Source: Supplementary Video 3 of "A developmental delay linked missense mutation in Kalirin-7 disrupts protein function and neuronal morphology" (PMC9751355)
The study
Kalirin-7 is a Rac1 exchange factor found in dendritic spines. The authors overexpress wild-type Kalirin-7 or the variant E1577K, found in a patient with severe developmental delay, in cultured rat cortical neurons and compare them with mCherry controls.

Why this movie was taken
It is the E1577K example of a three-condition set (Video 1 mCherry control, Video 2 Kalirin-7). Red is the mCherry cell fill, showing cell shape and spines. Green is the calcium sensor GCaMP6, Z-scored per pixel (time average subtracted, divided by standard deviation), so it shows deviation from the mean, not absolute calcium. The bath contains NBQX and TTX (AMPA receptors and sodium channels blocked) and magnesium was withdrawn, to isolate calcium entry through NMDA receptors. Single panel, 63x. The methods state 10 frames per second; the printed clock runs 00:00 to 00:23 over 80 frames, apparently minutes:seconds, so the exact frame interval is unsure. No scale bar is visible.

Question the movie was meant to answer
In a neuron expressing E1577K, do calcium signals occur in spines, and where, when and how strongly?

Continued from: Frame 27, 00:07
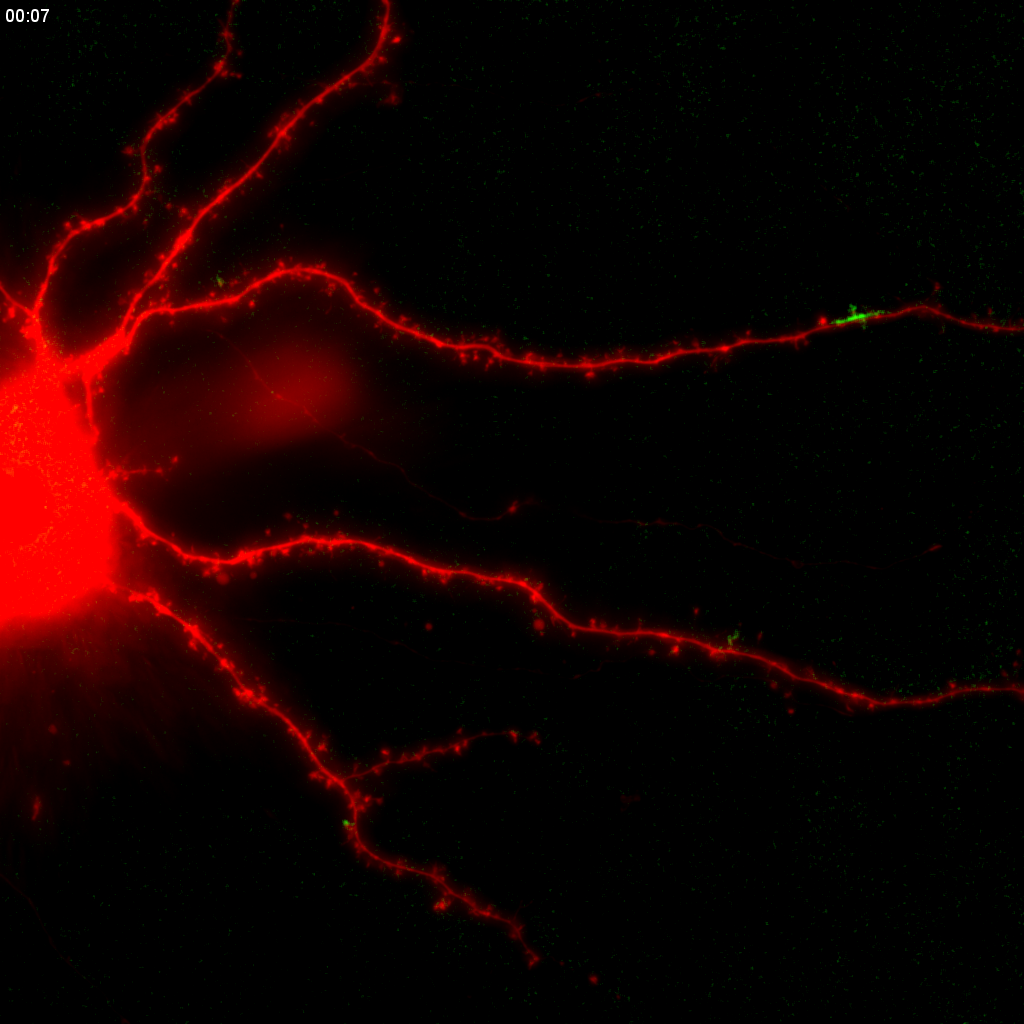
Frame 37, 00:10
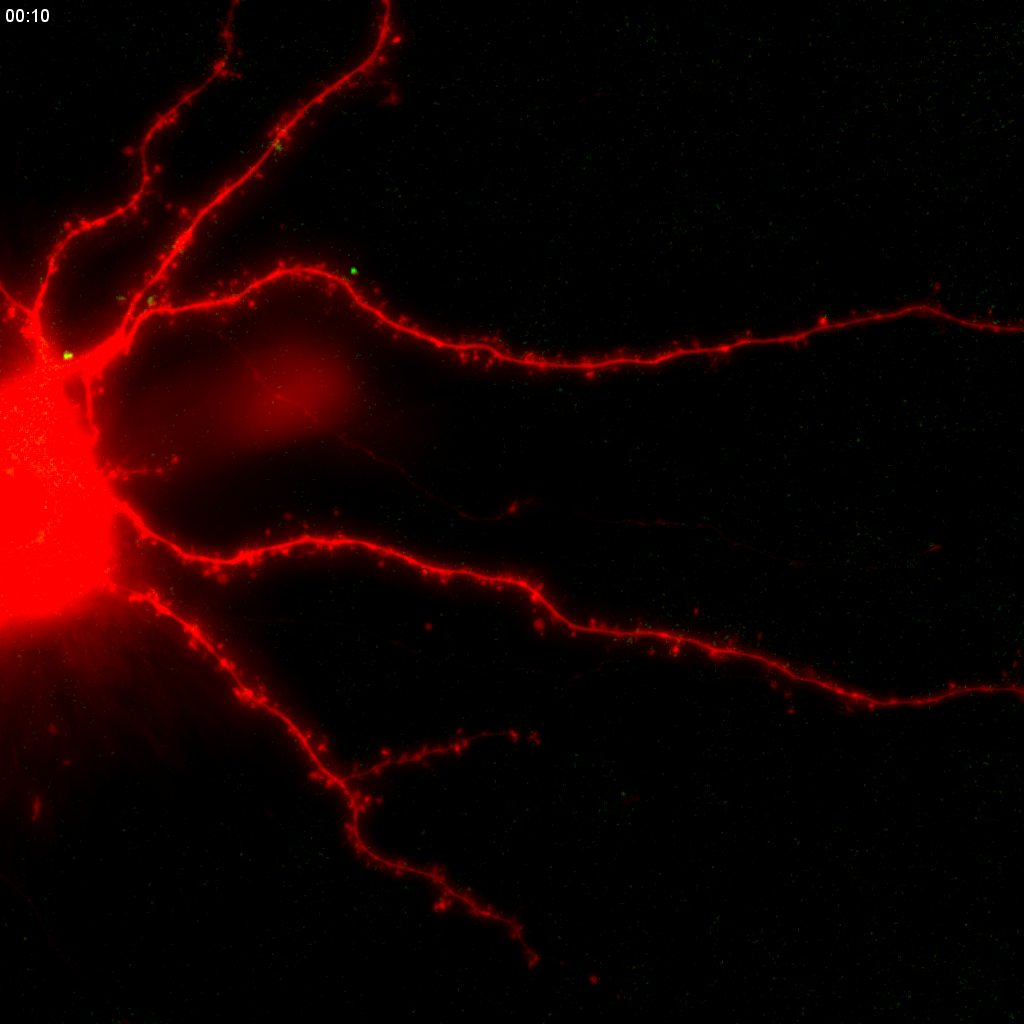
Calcium in the distal upper dendrite moved along the shaft as it cleared. One frame after the peak the spine and the original stretch had fallen to about half or less, while shaft farther from the soma brightened and the signal grew about a third longer, chiefly outward. A frame later almost nothing remained. That order fits calcium, or calcium-bound GCaMP6, diffusing along a thin shaft while pumps and buffers empty it; it is far too short and brief for a dendrite-wide wave. Such rapid clearance argues against prolonged release from internal stores, but not against a brief contribution.

A spot on the long upper dendrite past its crest then signalled for two frames, and the arbor was nearly silent for about half a second. A second shaft event followed: a short stretch of the proximal lower dendrite, with no spine standing out, rose strongly and was almost gone a frame later. A shaft synapse or a spine hidden above or below the shaft could produce it. Activity resumed between the proximal upper dendrites and, briefly, on the thin dendrite nearer the soma than its bend. Two compact rises now dominate: one just off the long dendrite past its crest, probably in a spine not seen active before, and one at the soma's edge between the upper dendrites' bases. Weaker spots lie beside the other proximal upper dendrite.

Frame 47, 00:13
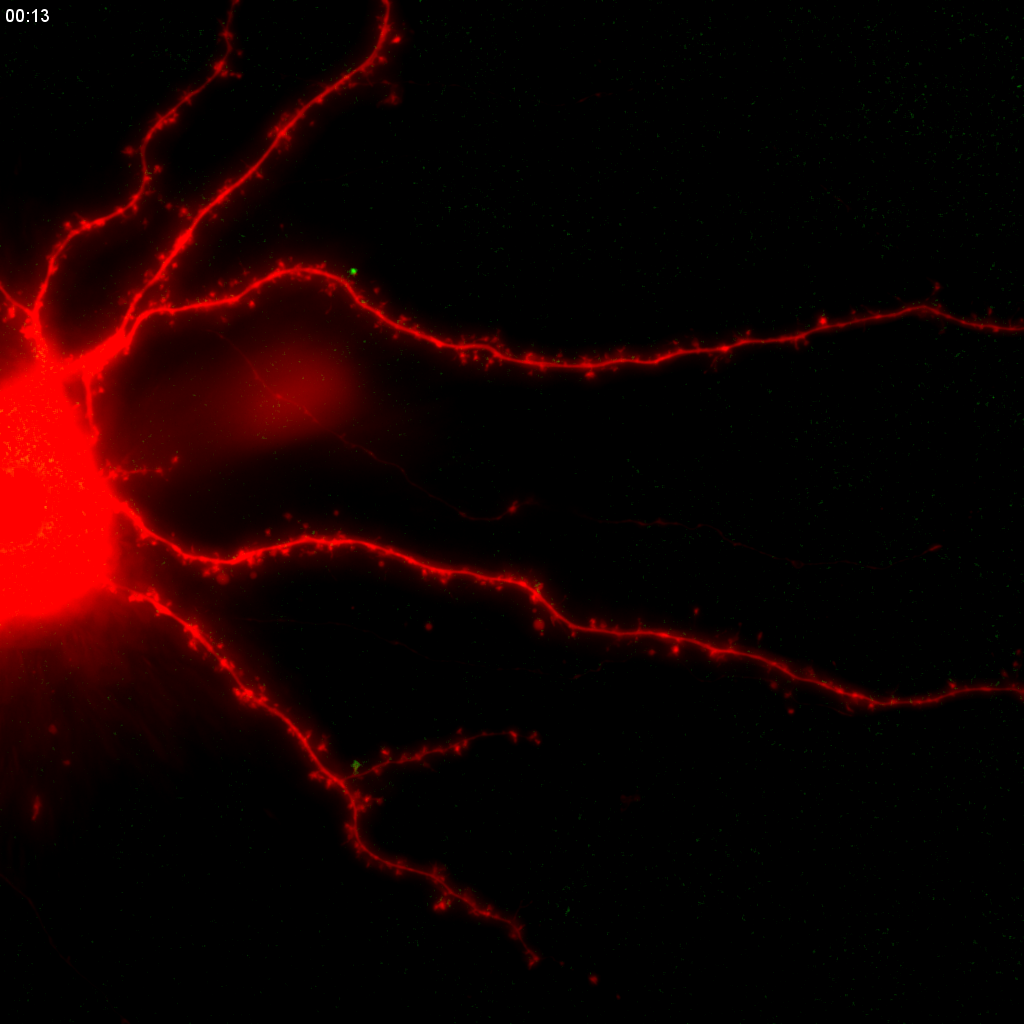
The synapse just off the long upper dendrite past its crest has released again. Its GCaMP6 signal faded over two further frames, stayed at background for about two seconds, then returned sharply at the same spot. A full recovery between two rises is good evidence of repeated release onto one site, and of NMDA receptors that remain responsive.

The strongest events in between lay elsewhere. The distal upper dendrite gave a second large event, closer to the soma than its first: a spine-like protrusion and the shaft beneath it rose within one frame and had mostly cleared by the next. The short stretch of proximal lower shaft that signalled near nine seconds then rose again over the same length, so this shaft site, like the spine, can be activated repeatedly. A frame later a spine before the lowest dendrite's branch point gave one of the brightest compact rises of the recording so far.

The distal lower dendrite, where earlier notes found only haze, gave its first clear event: a strong, compact rise in what is probably a spine against the shaft, shrinking over two frames. Two seconds later a smaller rise appeared at or beside that site. In between, calcium rose along a short stretch of shaft farther out with no obvious spine. The gap between them stayed dark, arguing against spread. A weaker rise now marks the side branch's base, at its earlier spine.

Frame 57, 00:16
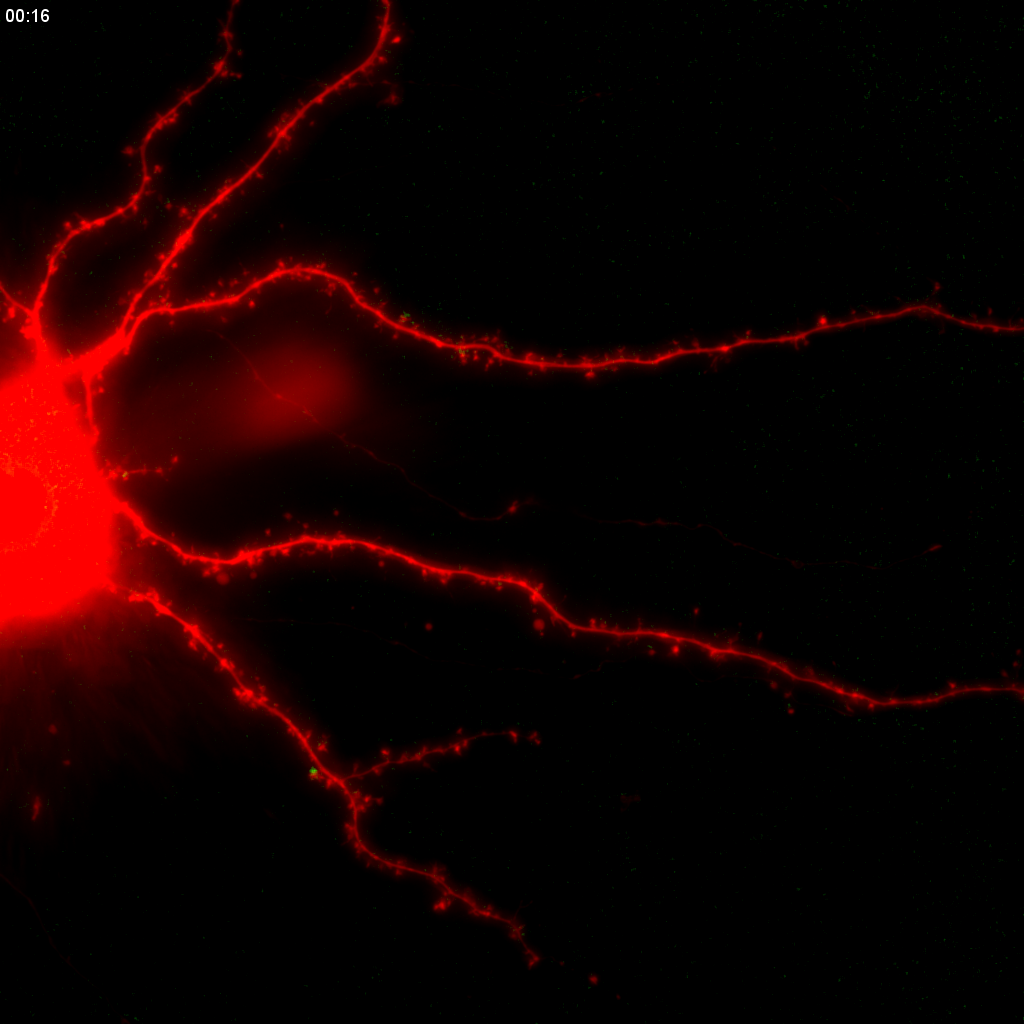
A spine just before the lowest dendrite's branch point has released repeatedly and gives the clearest rise now. It signalled strongly about 1.2 s ago, decayed over three frames to near background, and has risen again to a somewhat smaller height at the same spot, which had also been active near six seconds. Full recovery between rises favours separate releases onto one synapse.

Between those two rises a spine on the long upper dendrite, farther from the soma than the twice-active synapse past the crest, took up calcium strongly. GCaMP6 rose there from near background within one frame, filling a spine-like protrusion and reaching faintly toward the shaft, and fell to less than half a frame later. That fits brief NMDA receptor entry with slight leakage through the neck. In the same frame smaller rises appeared before that dendrite's crest and before the lower dendrite's bend, both at sites active earlier. A faint elevation now marks the spine cluster just beyond the large event, too weak to separate from noise. The crest synapse itself emptied within about a frame and stayed silent.

Before this burst, a point at the thin dendrite's base and a site on the outer lowest dendrite signalled briefly, and the arbor was almost silent for about half a second, as random release allows. The distal upper dendrite has been quiet throughout this interval.

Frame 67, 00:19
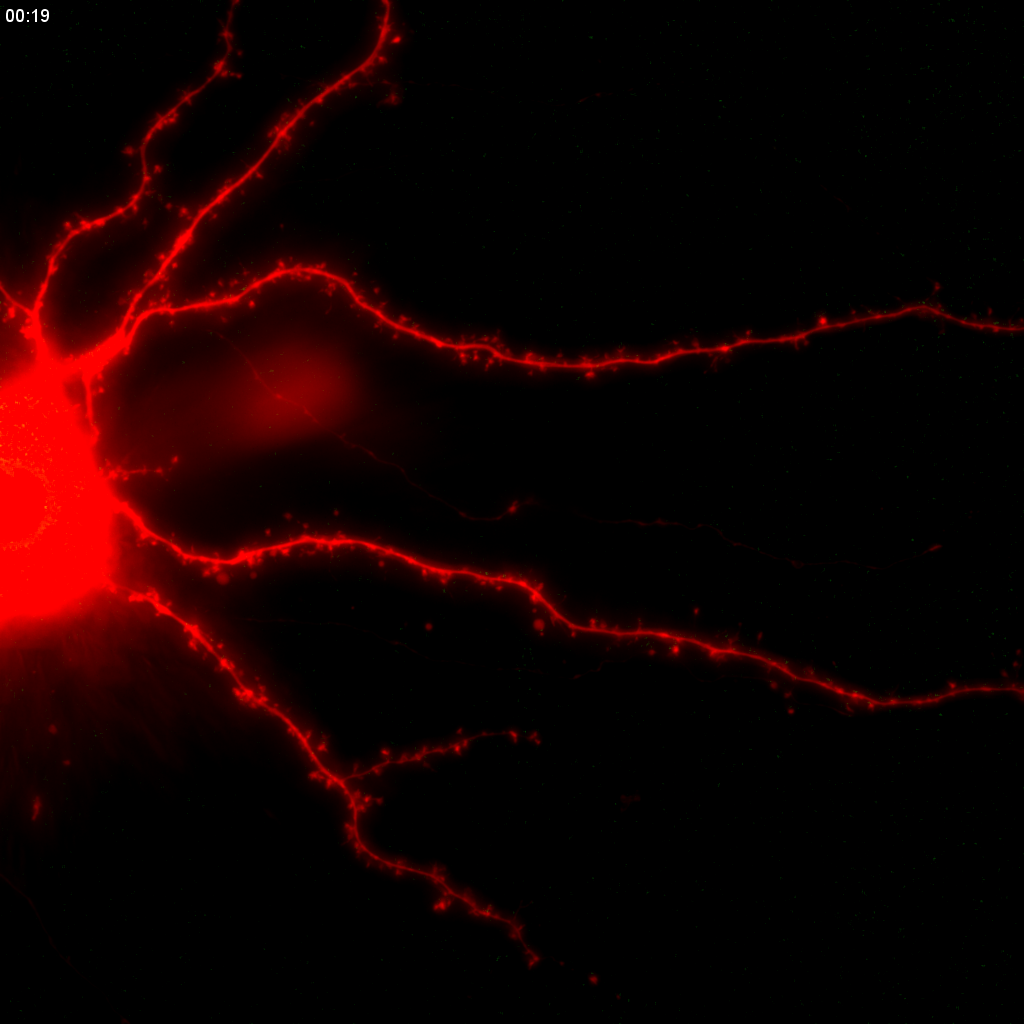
The distal upper dendrite has produced another strong synaptic event, its third, and cleared it, leaving the arbor almost silent. GCaMP6 rose within two frames to a bright peak at a small spine-like protrusion, with grainier signal reaching along the adjoining edge of the shaft. One frame later only faint traces remained near the spine and shaft, and these are now gone. The sequence fits NMDA receptor entry with limited leakage through the neck, although a neighbouring spine could have contributed. The event stayed local. It lies between the sites of the two earlier large events, well separated from both, so three different places on this dendrite have now given strong events. A weak rise marked this same protrusion about seven seconds earlier, so this synapse has probably released before.

The spine before the lowest dendrite's branch point emptied first, just as a spine before the lower dendrite's bend, active in the previous burst, fired more strongly than before. Brief compact points then appeared on the proximal lower and upper dendrites, and later a distinct one past the long dendrite's crest. The present silence fits random vesicle release. Whether these seconds of signalling remodel any spine cannot be told, because the mCherry image is a single still.

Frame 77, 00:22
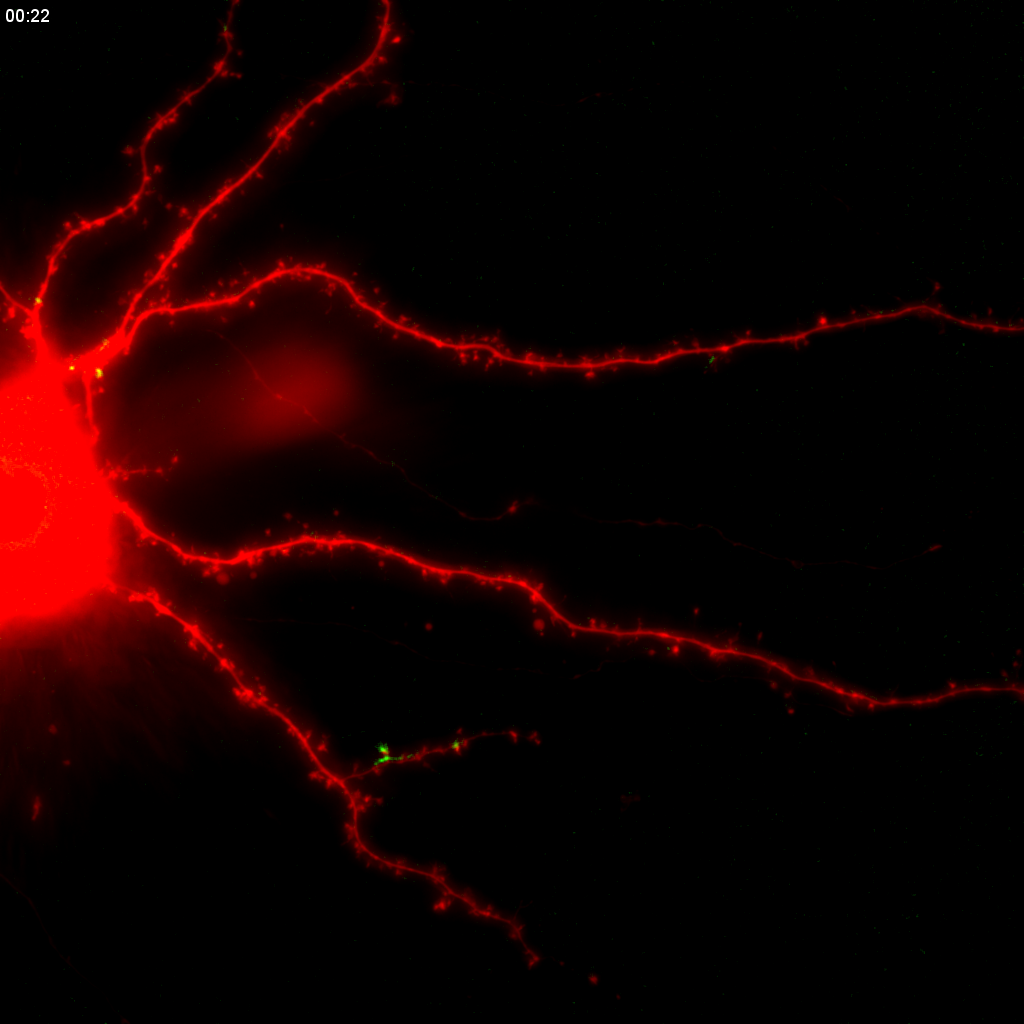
After more than a second of near silence, calcium entry has returned as the densest burst of the recording. A spine beyond the lower dendrite's bend signalled first and cleared. Then about seven scattered sites rose within one frame, on five dendrites, most strongly a spine at the thin dendrite's base and one midway along the lowest dendrite's side branch. Several of these sites, including the thin dendrite's base, had been active before. That many simultaneous onsets is more than independent random release would usually give, so a shared presynaptic axon or brief common drive is possible, though one burst is weak evidence. The dark shafts between sites argue against a spike in this neuron.

The spine midway along the side branch peaked at once and has lost more than half its GCaMP6 signal. Nearer the branch base, calcium appeared in the same frame as that peak, at first more strongly in a short stretch of shaft than in the spine head above it; the head then caught up and is now slightly the brighter. The gap to the midway spine was dark when both began, so spread from it is unlikely. A shaft that leads its spine does not fit simple leakage from the head, so a synapse on the shaft or a neighbouring hidden spine is likelier to have started it. The thin dendrite's base is now fading while compact points appear near the soma.

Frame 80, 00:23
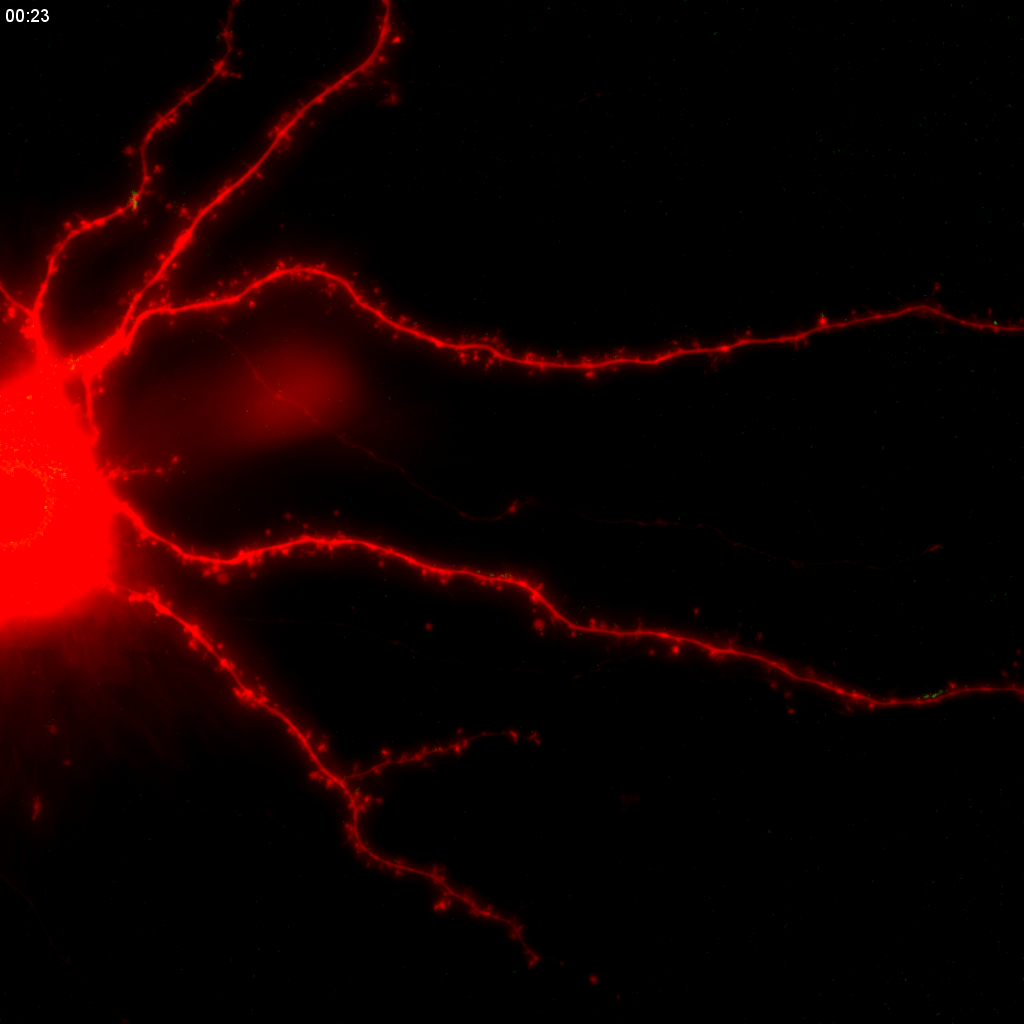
The side branch has cleared its last large calcium load. The spine midway along it emptied first. Nearer the base, GCaMP6 in spine head and shaft fell together over one frame and both were at background a frame later, so the previous view caught that event near its peak. The head held calcium no longer than the shaft. The two compartments therefore behaved as one, as expected of free exchange through the neck or of synapses on both, and the signal never travelled far outward.

Meanwhile a synapse at the thin upper dendrite's bend signalled strongly and is now fading, close to earlier activity there. A signal near the soma lasted a few frames and has nearly gone. A faint elevation along the distal lower shaft lies over the stretch that signalled near twelve seconds.

Across the recording, calcium signals do occur in spines of this E1577K neuron, briefly, locally and often repeatedly, and some involve a stretch of shaft as well. Whether these events are weaker or rarer than with wild-type Kalirin-7 cannot be settled from one cell, and Z-scoring hides absolute amplitude. Spine shape cannot be followed, because the mCherry image is a still.

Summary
This cortical neuron, overexpressing Kalirin-7 E1577K, carries many spines. With AMPA receptors and action potentials blocked and magnesium withdrawn, spontaneously released glutamate should admit calcium mainly through NMDA receptors. GCaMP6 rose in brief, scattered, mostly spine-sized events: roughly 70 to 90 can be separated, about nine in ten lasting one or two frames (0.3–0.6 s by the clock). At 00:00–00:01 single spines flickered on several dendrites. From 00:01 to 00:03 three spines on the lowest dendrite fired in succession while the shaft between them stayed dark. At 00:04–00:05 signal at the side-branch base briefly reached a neighbouring spot. Longer stretches of shaft then took part: the thin dendrite at 00:05–00:06, three separate places on the distal upper dendrite at 00:07, 00:12 and 00:18, and one stretch of the lower dendrite twice, at 00:09 and 00:12. A synapse past the long dendrite's crest fired at 00:10 and again at 00:13, and a spine before the lowest dendrite's branch point at 00:06, 00:15 and 00:16. After near silence around 00:19–00:20, about seven sites rose in one frame at 00:22. By 00:23 only weak sites remained. No dendrite-wide wave appeared. The mCherry image is a single still, so spine remodelling cannot be judged.

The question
The movie answers partly. Calcium signals do occur in or beside spines of this E1577K neuron, on every major dendrite, at scattered times throughout. The clearest evidence is the lowest dendrite at 00:01–00:03, the side branch at 00:04 and 00:22, and the spines that fired repeatedly. Some early rises barely exceed noise, and some signals lie off the mCherry outline. Strength is not answered: Z-scoring hides absolute amplitude, and the brightest events reach the display ceiling. The clock runs at exactly ten frames per three seconds, as if every third frame of a 10-per-second recording were shown, but this is a guess. NMDA receptor entry is inferred, since no blocker is shown. Counted the same way, the example cells gave 71 events here, 91 in the mCherry control and 175 with wild-type Kalirin-7, from similar areas of dendrite. The order held at stricter and looser thresholds. One cell per condition and this movie's much larger baseline drift, which lowers Z-scores, prevent any claim about E1577K.

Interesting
First, some events covered a stretch of shaft several spine widths long, and at the side-branch base at 00:22 the shaft led the spine. At 00:07 the signal also spread along the shaft as it faded. Wide necks, shaft synapses, internal stores or voltage-gated channels could explain this. In hippocampal cultures, spontaneous calcium transients needed NMDA receptors and were reduced by ryanodine (PMC4534843). I am fairly sure of the pattern, unsure of the cause, and shaft-length events also occur in both companion movies, so they are not special to the variant. APV would test NMDA receptor dependence; ryanodine and nimodipine would test amplification, and super-resolution imaging would measure necks.

Second, about 40% of events recurred at a site active at another time, against under 10% expected if events fell at random along the dendrites. Confidence in repetition is high. Random release onto a limited set of responsive synapses would explain much of it, and high release probability could add to it. The burst at 00:22 held more simultaneous onsets than shuffled times usually give (about 1 in 100), so a shared axon is possible, with low confidence. Longer recordings and presynaptic labelling would test both.

Third, positive GCaMP6 speckle fell about tenfold in areas away from the neuron and about threefold along the dendrites, far more than in either companion movie. Bleaching or focus drift is most likely, since it extends beyond the neuron; falling resting calcium is possible. It weakens the early haze as evidence of synaptic entry, and drift inflates each pixel's deviation, making events look smaller. Raw traces, detrending and a calcium-insensitive reference would separate these.

